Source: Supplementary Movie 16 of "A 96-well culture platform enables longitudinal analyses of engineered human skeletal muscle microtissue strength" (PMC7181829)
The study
The authors cast a 96-well silicone (PDMS) plate. Each elliptical well holds two flexible vertical posts. Primary human myogenic progenitor cells in a fibrin-based gel are seeded around the posts to form a muscle microtissue (hMMT), which is tested for force and calcium responses and for drug effects.

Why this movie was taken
Unsure. The text cites Movie 16 for the region of interest used in calcium-fluorescence analysis, but the frames available are bright-field, with no fluorescence, box or label. They resemble the paper's bright-field recordings of a whole hMMT, made with a phone on a microscope. One microtissue is seen from above, held between a post at the left and one at the right. Single panel; no marker is visible. Culture day, any drug, any electrical or acetylcholine stimulation, playback speed, timing and scale are not known. Many frames are repeats.

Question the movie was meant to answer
Not certain; for these frames, do the microtissue and its posts move or change shape during the recording, and if so when and how?

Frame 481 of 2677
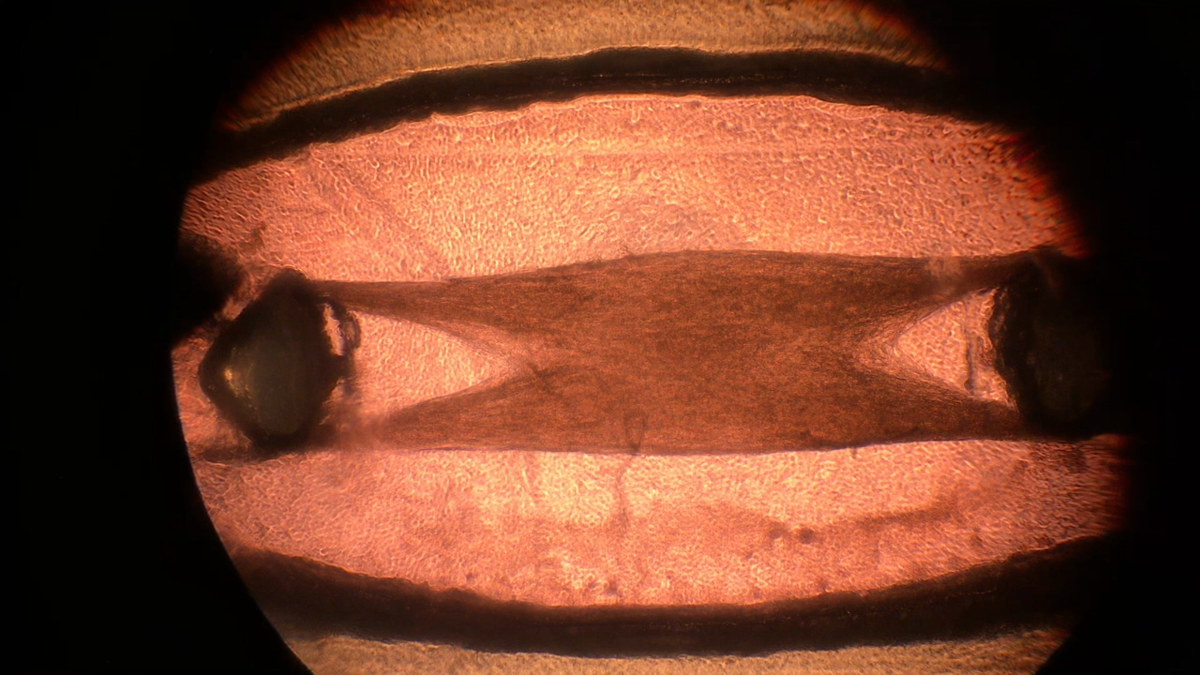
A human skeletal muscle microtissue is suspended between two flexible silicone posts, which serve as artificial tendons. The authors' opening title card announces an introduction to microtissue stimulation and names the event as a 20 Hz tetanus contraction; in their companion movies 20 Hz stimulation is electrical. On this platform the posts supply the uniaxial tension along which the cells self-organise (PMC12882220), and myogenic progenitors fuse into multinucleated myotubes. When such a myotube is excited, its membrane depolarises, calcium leaves the sarcoplasmic reticulum, and myosin pulls on actin. At 20 Hz each new stimulus probably arrives before relaxation is complete, so contractions should fuse into one sustained pull. That pull bends the posts inward, so post displacement, with known post stiffness, reports force.

Here the tissue has already compacted into one dense, continuous band, well clear of the side walls of the well. It divides at each end into two arms that anchor around the post, leaving a V-shaped gap where the arms merge. Fine streaks run lengthwise through the arms and body, consistent with aligned myotubes, though bright field cannot confirm fusion or sarcomeres. The taut arms and unbroken anchorage suggest a resting tension, probably shared by myotubes and remodelled matrix. This is the reference shape for judging later movement.

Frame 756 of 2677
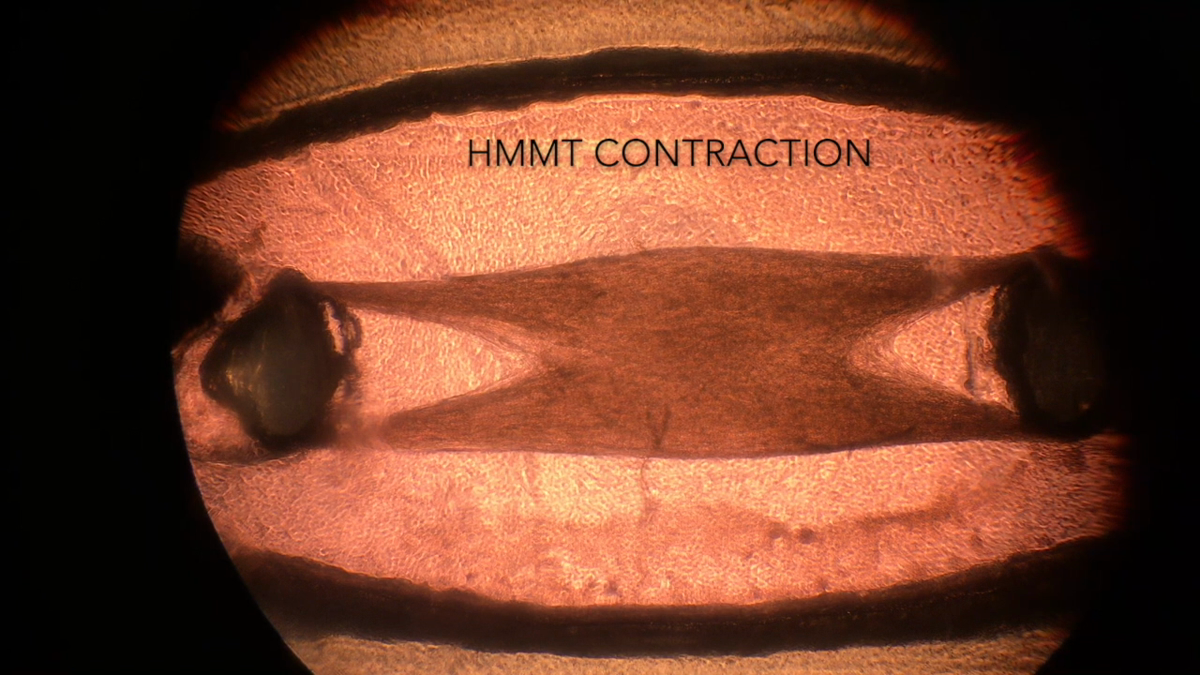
The microtissue contracts and bends both posts inward. Movement starts abruptly at about frame 516; the central body shortens along the post-to-post axis and bulges sideways, widening by about 7%, as muscle does when it shortens at nearly constant volume. Half of the shortening is done by about 536 and most by 573; the tissue then tightens slowly to a peak near 671, begins to ease at about 690 and has relaxed roughly halfway by 756.

The pull is uneven. The left arms move about 5.5% of the post spacing toward the centre, the right arms only about 1.3%. The left post's dark body tilts inward and exposes floor behind it, shifting about 3.5% of the post spacing. The right post, dim in shadow, also swings its face toward the tissue by about 2%. The left arms travel further than their post, so they also lengthen, probably as compliant tissue in series with stronger central myotubes.

The authors label this a 20 Hz tetanus, and the smooth, held plateau fits: calcium release is probably sustained, and crossbridges cycle without time to relax between stimuli. The slow late rise could be series elastic tissue still stretching. The reversal argues against gradual gel compaction.

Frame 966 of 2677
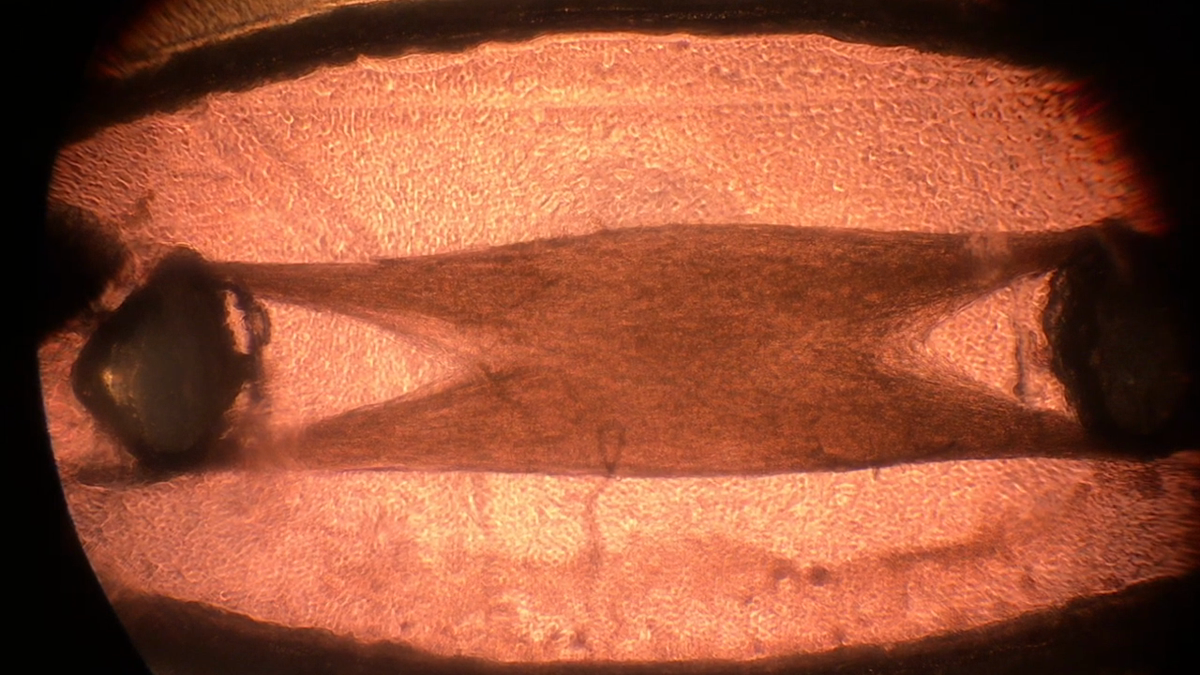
The microtissue relaxes, quickly at first and then with a slow tail that has not finished when the view changes. By frame 791 the left arms have given back about four-fifths of their excursion: the strand on the lower flank swings back toward the left post and closes from a fork into a loop, while the left V-shaped gap shortens as its apex retreats. The contraction is therefore largely reversible, with both arms still attached to their posts.

In skeletal muscle, relaxation follows when SERCA pumps calcium back into the sarcoplasmic reticulum, troponin-tropomyosin again blocks actin and crossbridges detach. Here the bent posts and stretched arms probably supply the elastic recoil that re-lengthens the central myotubes.

From 791 to about 920 recoil creeps on, leaving the upper left arm roughly 7% of its excursion short of its starting place. Both posts, by contrast, are back within about 3% of theirs. The leftover is therefore mostly inside the tissue, with the left arms slightly long and the body slightly short, as viscoelastic matrix would leave it; some remaining active tone is also possible. No spontaneous twitch appears. At 966 the view is magnified, which is zoom and not tissue growth.

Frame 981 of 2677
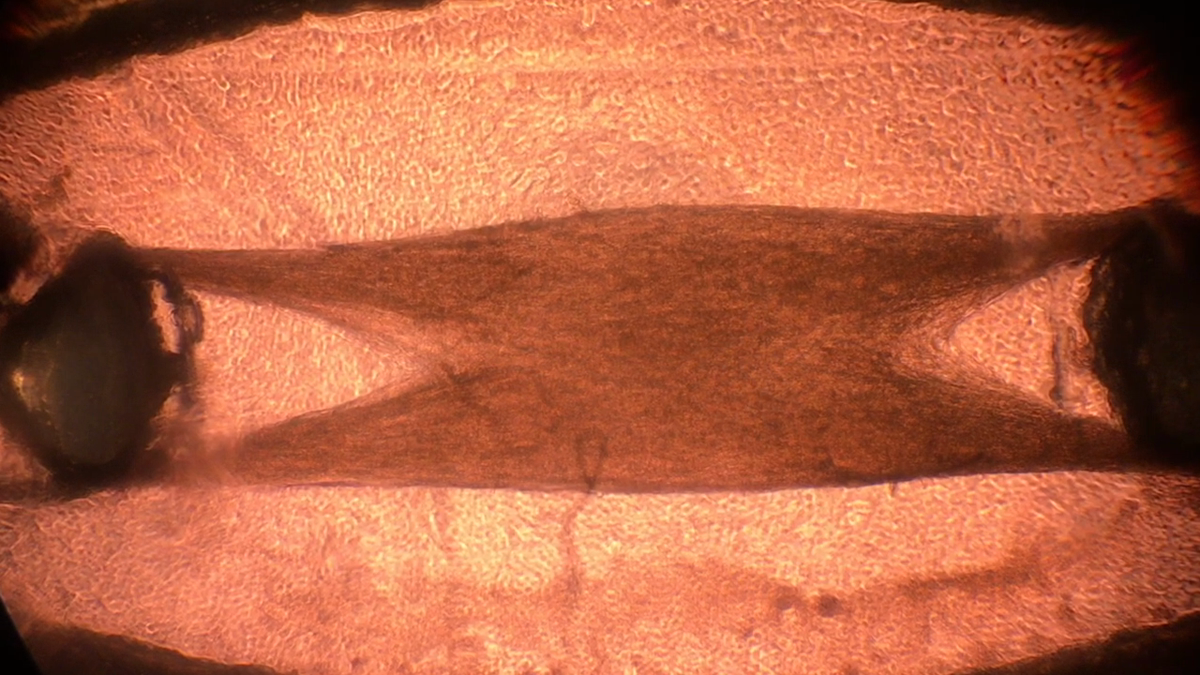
The microtissue stays at rest, with no sign of a new contraction. The posts seem to move apart and the body seems to widen, but the well floor and walls expand in the same proportion, so this is a continuing zoom and not post recoil or muscle bulging. Relative to post spacing, both V-shaped gaps keep nearly the same depth, the body keeps about the same width, and the strand on the lower flank stays a closed loop instead of opening and swinging toward the right post as it did during contraction.

Both arms remain straight and anchored, so the tissue probably still holds a steady passive tension, shared by matrix and unstimulated myotubes and balanced by the posts. With crossbridge cycling low, that balance would leave the shape unchanged. Bright field cannot exclude calcium release too weak to shorten the tissue, and this interval is too short to rule out spontaneous twitching.

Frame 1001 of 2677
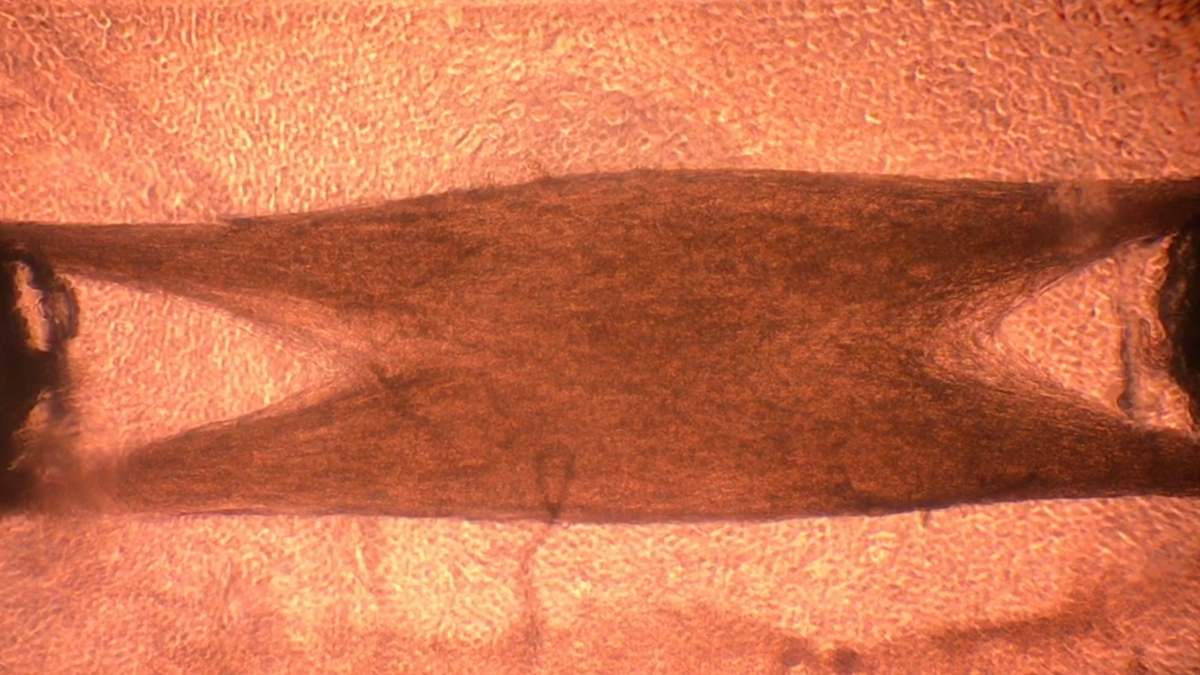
The microtissue remains relaxed, with no contraction or lengthening. Body width, the distance between the two gap apices and the distance between the posts' inner edges all grow by about a fifth to a quarter together, as the zoom predicts. A contraction would have drawn the apices together while widening the body, and the strand on the lower flank would have swung toward the right post, but it stays a closed loop.

The closer view shows how the resting tissue carries load. Fine streaks follow each arm into the body, and thin layers curve around the right apex from one arm toward the other. Cells and matrix there have probably aligned along the free edge, where tension from the two arms meets, though bright field cannot separate myotubes from other cells or remodelled matrix.

Most of both posts now lies outside the view, so later contractions will be easier to judge from tissue shortening than from post bending.

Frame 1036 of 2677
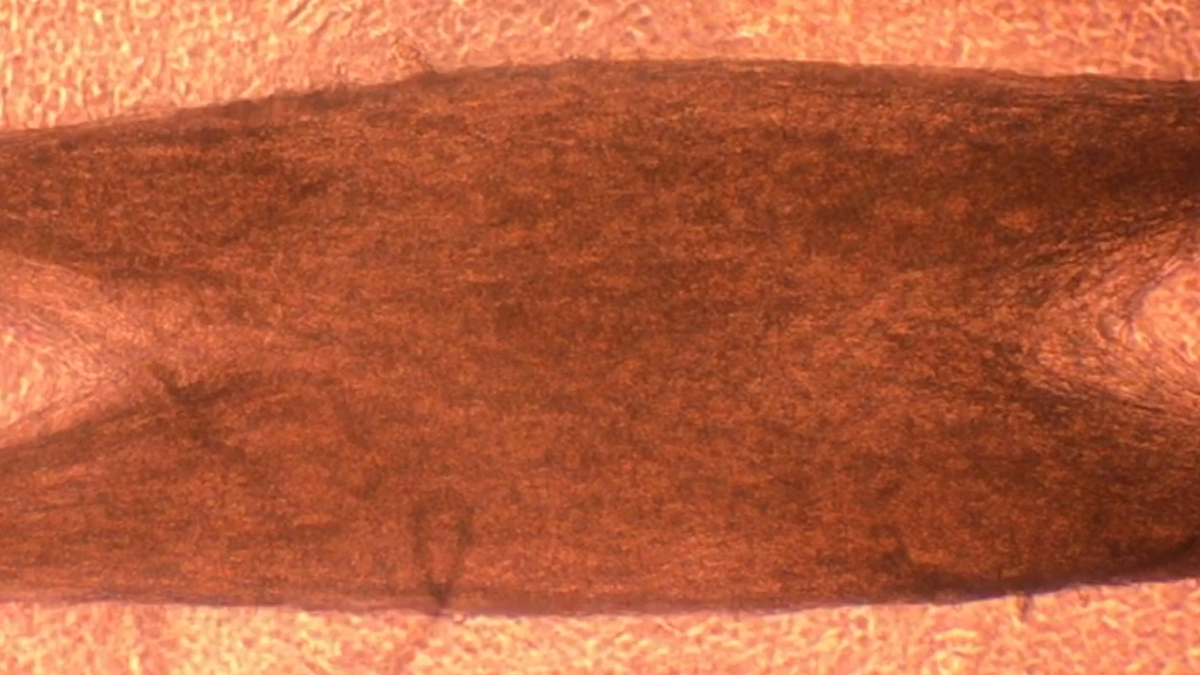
The microtissue stays relaxed: no part of it shortens, lengthens or twitches. Body width, the distance between the gap apices, and the spacing between the dark mark near the left apex, the strand loop and the small spur on the lower flank all grow together, by a little under 60%, as expected from the continuing zoom. Local contraction would have drawn some of these landmarks together relative to the others, so the resting tension is steady within the body as well as end to end, at least at this resolution.

Fine, mostly lengthwise streaks run through the body, while pale layers wrap the right apex and continue into both arms. This rim transmits more light, so it is probably thinner or holds fewer cells than the body, perhaps a matrix-rich edge that transfers load between arms. Cross-striations are not resolved, so myotube maturity stays unknown. Both posts have left the view, so later shortening could no longer be related to post bending.

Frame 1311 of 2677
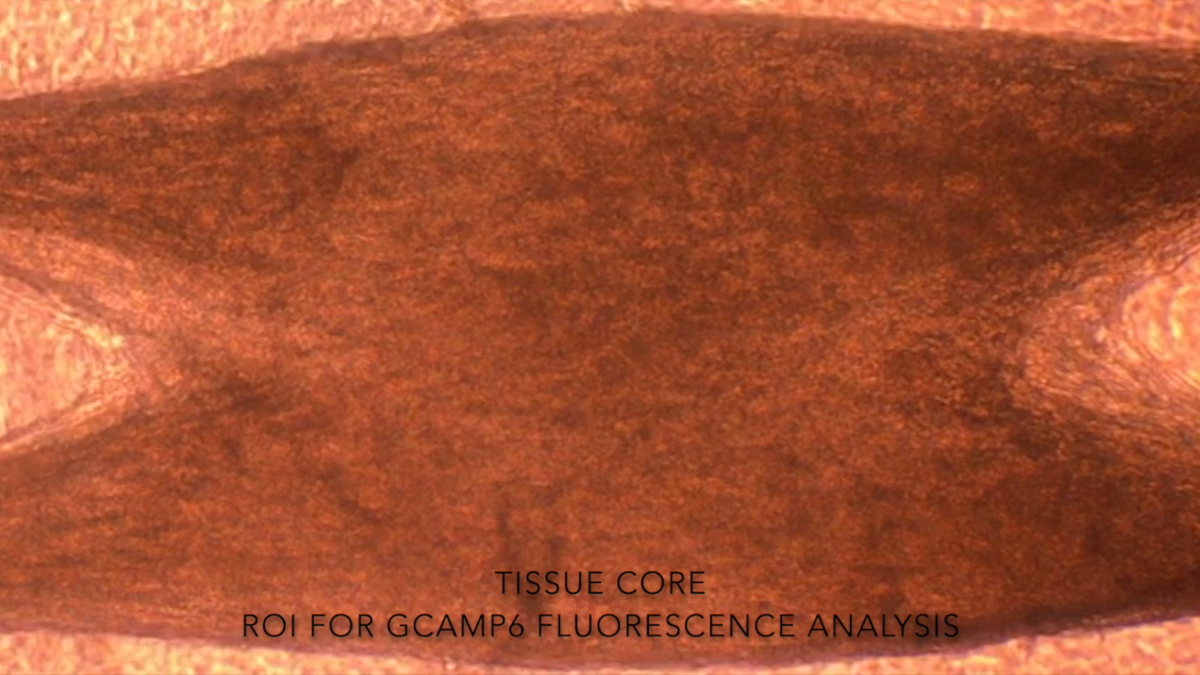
The microtissue contracts again: the central myotubes start shortening at about frame 1100, the shortening is half done by about 1116, and the body is nearly at full width by 1173. Residual zoom cannot explain this, because it would separate the gap apices, yet they draw closer while both flanks bulge. The strand on the lower flank opens from a loop into a fork and swings toward the right post, as before. The left side again moves about four times as far as the right, close to the ratio in the first contraction, so the asymmetry probably reflects stable regional differences.

This is a separate contraction and not the first one shown again: it starts from a slightly less relaxed shape than the opening one, and it is held about 30 frames longer. From 1173 the tissue still tightens slightly, peaks by about 1266 to 1296, and only begins to ease at about 1306. That is what sustained calcium release and crossbridge cycling under a 20 Hz train should give.

The caption names this body as the core where GCaMP6, a calcium reporter, is analysed. Bright field shows the mechanical output, not calcium itself. Since myotubes shift and bunch here, contraction could also alter fluorescence within a fixed region.

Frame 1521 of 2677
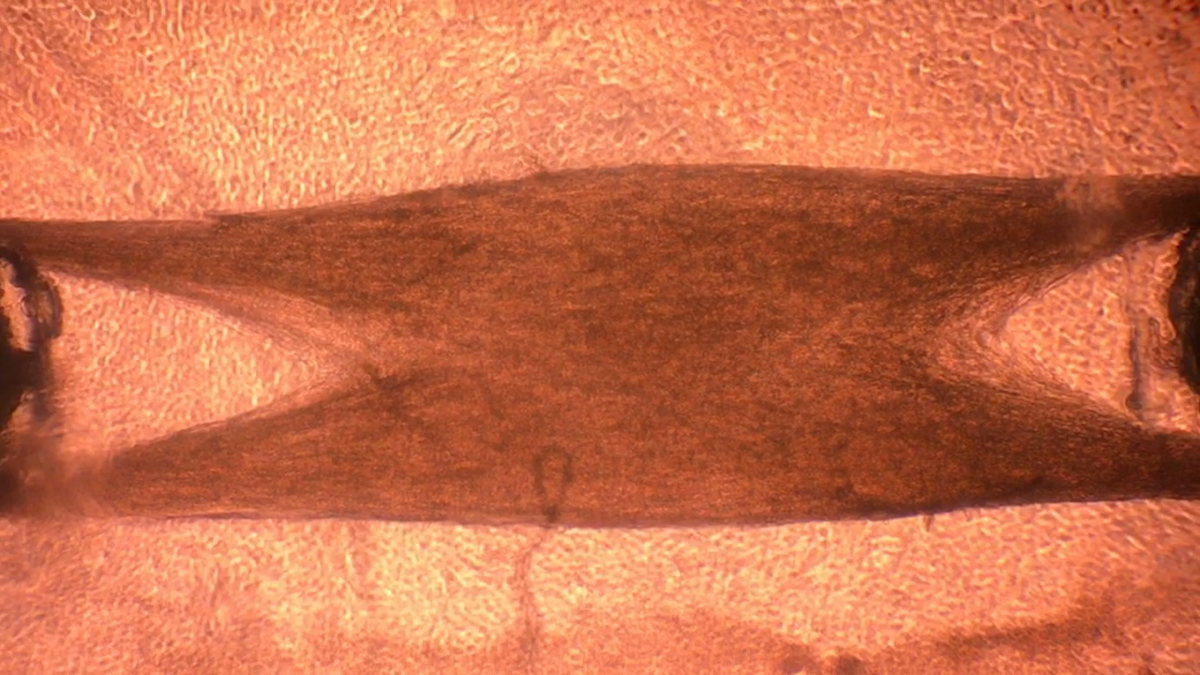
The microtissue relaxes from its second contraction and returns close to rest. Easing, already slight by frame 1316, becomes rapid from about 1336 to 1376 and is nearly complete by 1451. Both gap apices withdraw toward their posts, the left one further, as the flanks flatten. The strand on the lower flank swings back toward the left post and closes into a loop. As before, calcium reuptake and crossbridge detachment probably let the elastic arms, posts and matrix re-lengthen the central myotubes, with the largest return where they had shortened most.

At 1521 a wider view restores parts of both posts. Body width and landmark spacings shrink by a similar factor, so the resting shape is kept and the arms remain intact.

The excursion nearly matches that of the first contraction, while the hold was longer, so the tissue could repeat a full tetanus without an obvious loss of shortening. Slightly unequal early contractions are not unusual: in later work on this platform the first and second contractions were often irregular and were left out of analysis (PMC12882220). Two contractions are too few to judge fatigue.

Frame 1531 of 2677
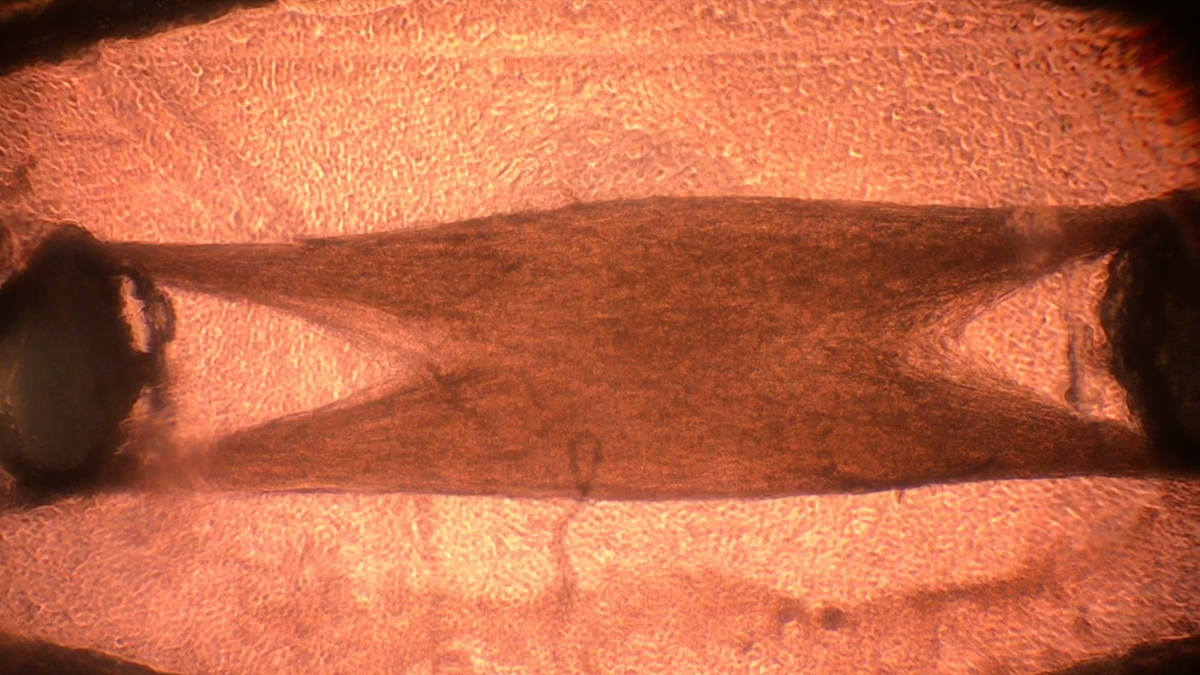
The microtissue stays relaxed, with no new contraction and no obvious further recoil. Body width, the distance between the gap apices and the spacing of the posts' inner edges all shrink by about one-sixth, as a zoom-out predicts, and the strand on the lower flank remains a closed loop. The end of the second relaxation therefore holds steady over this short interval.

With both attachments back in view, the resting tissue is clearly asymmetric: the left gap reaches over a quarter of the way between the posts, the right one only about a sixth. In a suspended tissue at rest or pulling slowly, both ends must carry nearly the same total tension. The larger movement of the left side during contraction is therefore unlikely to mean a stronger pull there. In the first contraction the left post tilted further than the right, which accounts for part of it, and the longer left arms, probably more compliant, stretched to supply the rest. A different height of attachment on the two posts could explain their unequal tilt.

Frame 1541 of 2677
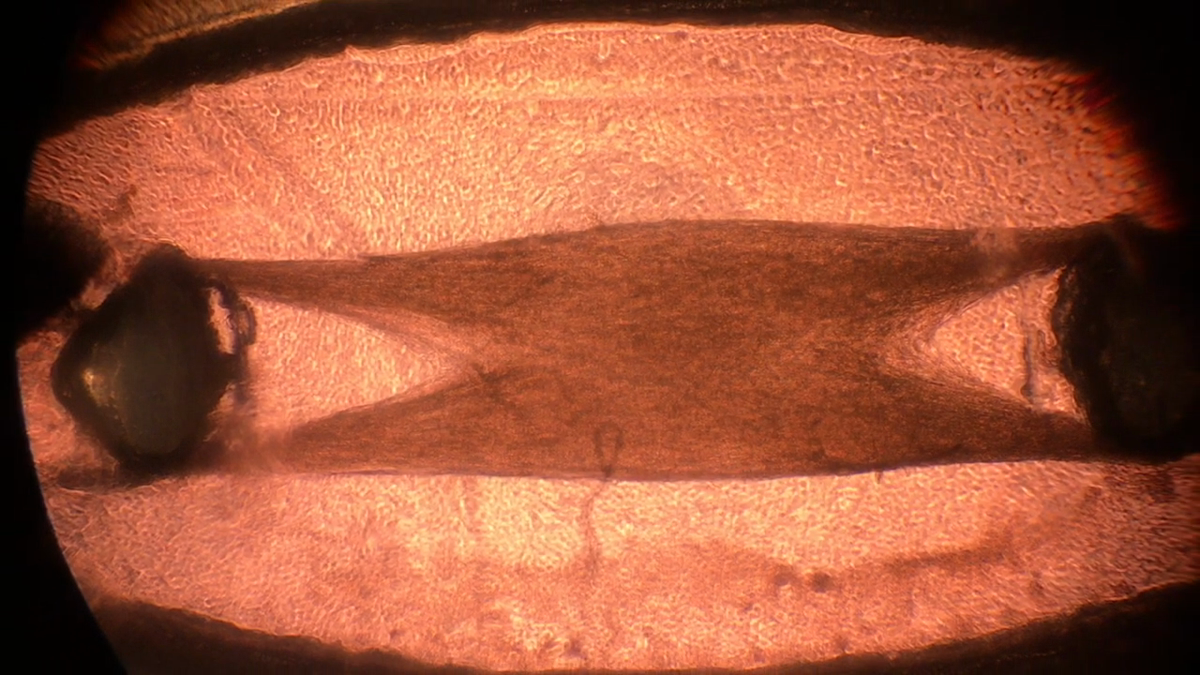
The microtissue stays at rest, with no contraction or further recoil. Body width, the distance between the gap apices, the spacing from strand loop to spur and the distance between the posts' inner edges all shrink by about one-seventh. Marks on the well floor close up equally, so this is zoom-out and not muscle shortening. The strand on the lower flank also remains a closed loop.

The wider view shows the whole left post, with both arms still meeting its upper and lower edges and no sign of slipping or tearing. In this platform, tissue normally wraps around the posts. Here the dark post outline may include such a sling, but bright field cannot separate tissue from silicone. With the post and nearby well wall both visible, any later contraction can again be tested for inward post bending.

The gap asymmetry noted earlier is milder if the thin tissue rim at the right apex is counted as opening, making that gap about a fifth of the post spacing.

